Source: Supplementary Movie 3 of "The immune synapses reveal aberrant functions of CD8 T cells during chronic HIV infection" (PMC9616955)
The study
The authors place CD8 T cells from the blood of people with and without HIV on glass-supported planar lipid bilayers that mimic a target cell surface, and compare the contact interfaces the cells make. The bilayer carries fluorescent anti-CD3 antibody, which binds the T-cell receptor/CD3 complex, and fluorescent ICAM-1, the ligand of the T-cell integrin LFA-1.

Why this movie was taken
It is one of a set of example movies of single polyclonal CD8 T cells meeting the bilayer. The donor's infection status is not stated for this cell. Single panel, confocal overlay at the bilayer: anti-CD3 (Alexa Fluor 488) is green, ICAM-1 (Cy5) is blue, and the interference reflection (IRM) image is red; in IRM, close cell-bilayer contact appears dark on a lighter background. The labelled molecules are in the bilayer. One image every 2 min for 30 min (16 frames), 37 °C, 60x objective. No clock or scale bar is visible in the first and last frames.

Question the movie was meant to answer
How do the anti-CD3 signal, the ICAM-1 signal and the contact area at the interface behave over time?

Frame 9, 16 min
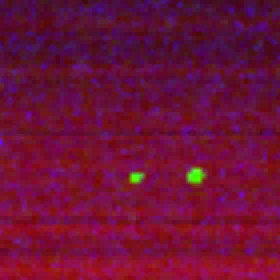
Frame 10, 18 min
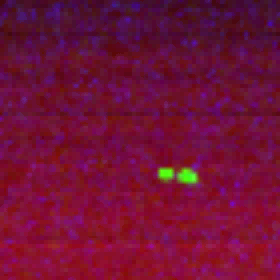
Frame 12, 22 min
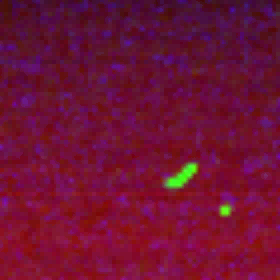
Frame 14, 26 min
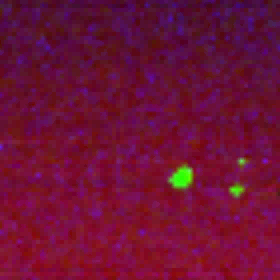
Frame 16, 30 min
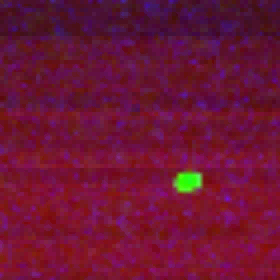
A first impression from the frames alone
Outlying receptor clusters swing sideways around the main foot at nearly constant distance, and only then move inward. Seen in frames: by eye from the contact sheets, the third cluster keeps roughly the same distance from the main one between 20 and 26 min while its bearing turns by roughly 55-60 degrees, mostly by 24 min. The fourth cluster also keeps its distance between 24 and 26 min while it swings the opposite way, toward the third. Only at 28 min does one elongated patch lie about halfway in. So transport looks two-step: tangential gathering first, then radial hauling. Known: centripetal actin flow moves receptor clusters radially inward, which does not predict an arc. Inference: the feet may sit on processes of nearly fixed length that pivot about the main anchor or are swept by the swinging body, and retraction begins only after neighbouring feet have been brought together. The notes call this delayed transport and do not describe the arc. Identity across 2 min gaps is assumed, and this is one cell with two clusters.

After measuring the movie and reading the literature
Late receptor spots follow the swinging cell body
In one CD8 T cell held to an artificial membrane by a stalk, two late receptor clusters appear to swing around the main anchor at about 5 micrometres and, in each of their five steps, shift toward where the cell body has swung, but an earlier cluster of the same cell did not, so this looks like a side effect of body wobble rather than a two-step transport programme.

This CD8 T cell never spreads. It holds the bilayer by a small anti-CD3-rich anchor while its body stands off on a stalk. The first reader saw two late receptor clusters circle this anchor before joining it.

The decisive mechanistic tests cannot be run: at 2 min intervals, without a membrane or actin label, dragging cannot be told from new clusters forming. Rigid co-rotation with the body was tested and failed: bearing changes agree in sign in only 4 of 8 steps.

The geometry itself is there, in 2 of 3 outlying clusters of one cell. From 20 to 26 min the third lies 48, 55, 53 and 56 px from the main cluster while its bearing goes 67, 38, 11, 13 degrees. The fourth goes from 59 to 62 px while turning 25 degrees the other way. The anchor is stationary to about 1.5 px. Identity is weakest between 20 and 22 min, when a dark IRM touchdown without anti-CD3 lies almost as close to the next spot as the green spot does.

The bright-field movie of the same cell adds the body. In 5 of 5 late steps the displacement points toward the body's new position (cosines 0.77 to 1.00), and IRM touchdowns occur under or near the body. I think, at about even odds, that the body touches down at tether length and drags or re-seeds these clusters. Several measurements oppose a simple version. At 20-22 min the body's bearing hardly changes while the third cluster turns 29 degrees. At 24 min that cluster is 65 px from the body with no visible link, and then stays put while the body returns. The second cluster ignores the body (cosines 0.53, 0.30, -0.54). The body is near the anchor at 28 min when the patch comes in, but far away by completed merger at 30 min.

The two-step programme is weaker still. The second cluster runs straight inward, 94, 75, 60, 22 px, and the third had stopped turning before the fourth approached.

None of three other-cell movies opened has separate feet on a tethered body, so repetition is untestable.

The source already reports wobbling, a uropod-like foot and merger. It plots no tracks, and Supplementary Fig. 2b, apparently this cell, jumps from 20 to 30 min. Outward TCR movement inside spread synapses is known but differs. What is left is a small descriptive detail: one cell, two clusters, five steps. Imaging every few seconds with a membrane label would decide it.

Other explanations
1. Identity exchange without following the body (independent spots that form and dissolve): about 30%. For: 2 min gaps, ambiguous frame 11-12 link, IRM-only touchdown in frame 11. Against: third-spot signal is 12.5k, 22.8k, 24.9k, 22.9k, resembling the second cluster's growth (15.2k, 24.5k, 25.8k); frames 13-14 (3.8 px) are securely one spot. Re-seeding beneath the moving body belongs to the main explanation.
2. Two-step programme (tangential gathering, then radial hauling): about 10%. For: order of events in the third and fourth clusters. Against: the second cluster goes straight in (0 of 3 steps mainly tangential); radial drift during the arc is outward; the third stopped turning before the fourth approached.
3. Fixed-length processes pivoting about the main anchor: about 10%. For: near-constant radius. Against: no process from main anchor to third cluster visible in frame 13, though thin ones would be missed.
4. Drift, duplicated frames or display artefact: under 1%; main cluster stationary while satellites move.

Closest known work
PMC9616955 (source, opened): nearest. Same cell; wobbling on a uropod-like foot and cluster merger reported. Left as new: the measured arc of two late clusters and their shifts toward the body's new position (5 of 5 steps, one cell).
PMC12936205 (opened in part): primary T cells on anti-CD3/ICAM-1 bilayers, about 40% of motile TCR clusters move outward at about 40 nm/s, guided by actin waves. Same: motion not only centripetal. Differs: microclusters inside a spread synapse, in/out direction, no tethered body.
PMC5775504 (keyword search): no passage matched uropod, tether or anchor; not read further.
PMC5560663 (actomyosin arcs), PMC10036606 (microvillar contacts): search results only, not opened.

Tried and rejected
Drift: main cluster fixed to about 1.5 px. Rigid co-rotation with the body: sign agreement 4 of 8. 'Inward only when the body returns' (my first version): withdrawn, because the final merger and one second-cluster step occur with the body away or receding. Generality within the cell: second cluster has no arc. Other cells: Movies 5, 7, 11 show broad contacts or a kinapse. Signal conservation for identity at frames 11-12: undecided, green saturates. Automatic body centroid in frame 14: rejected, body cut by the edge.

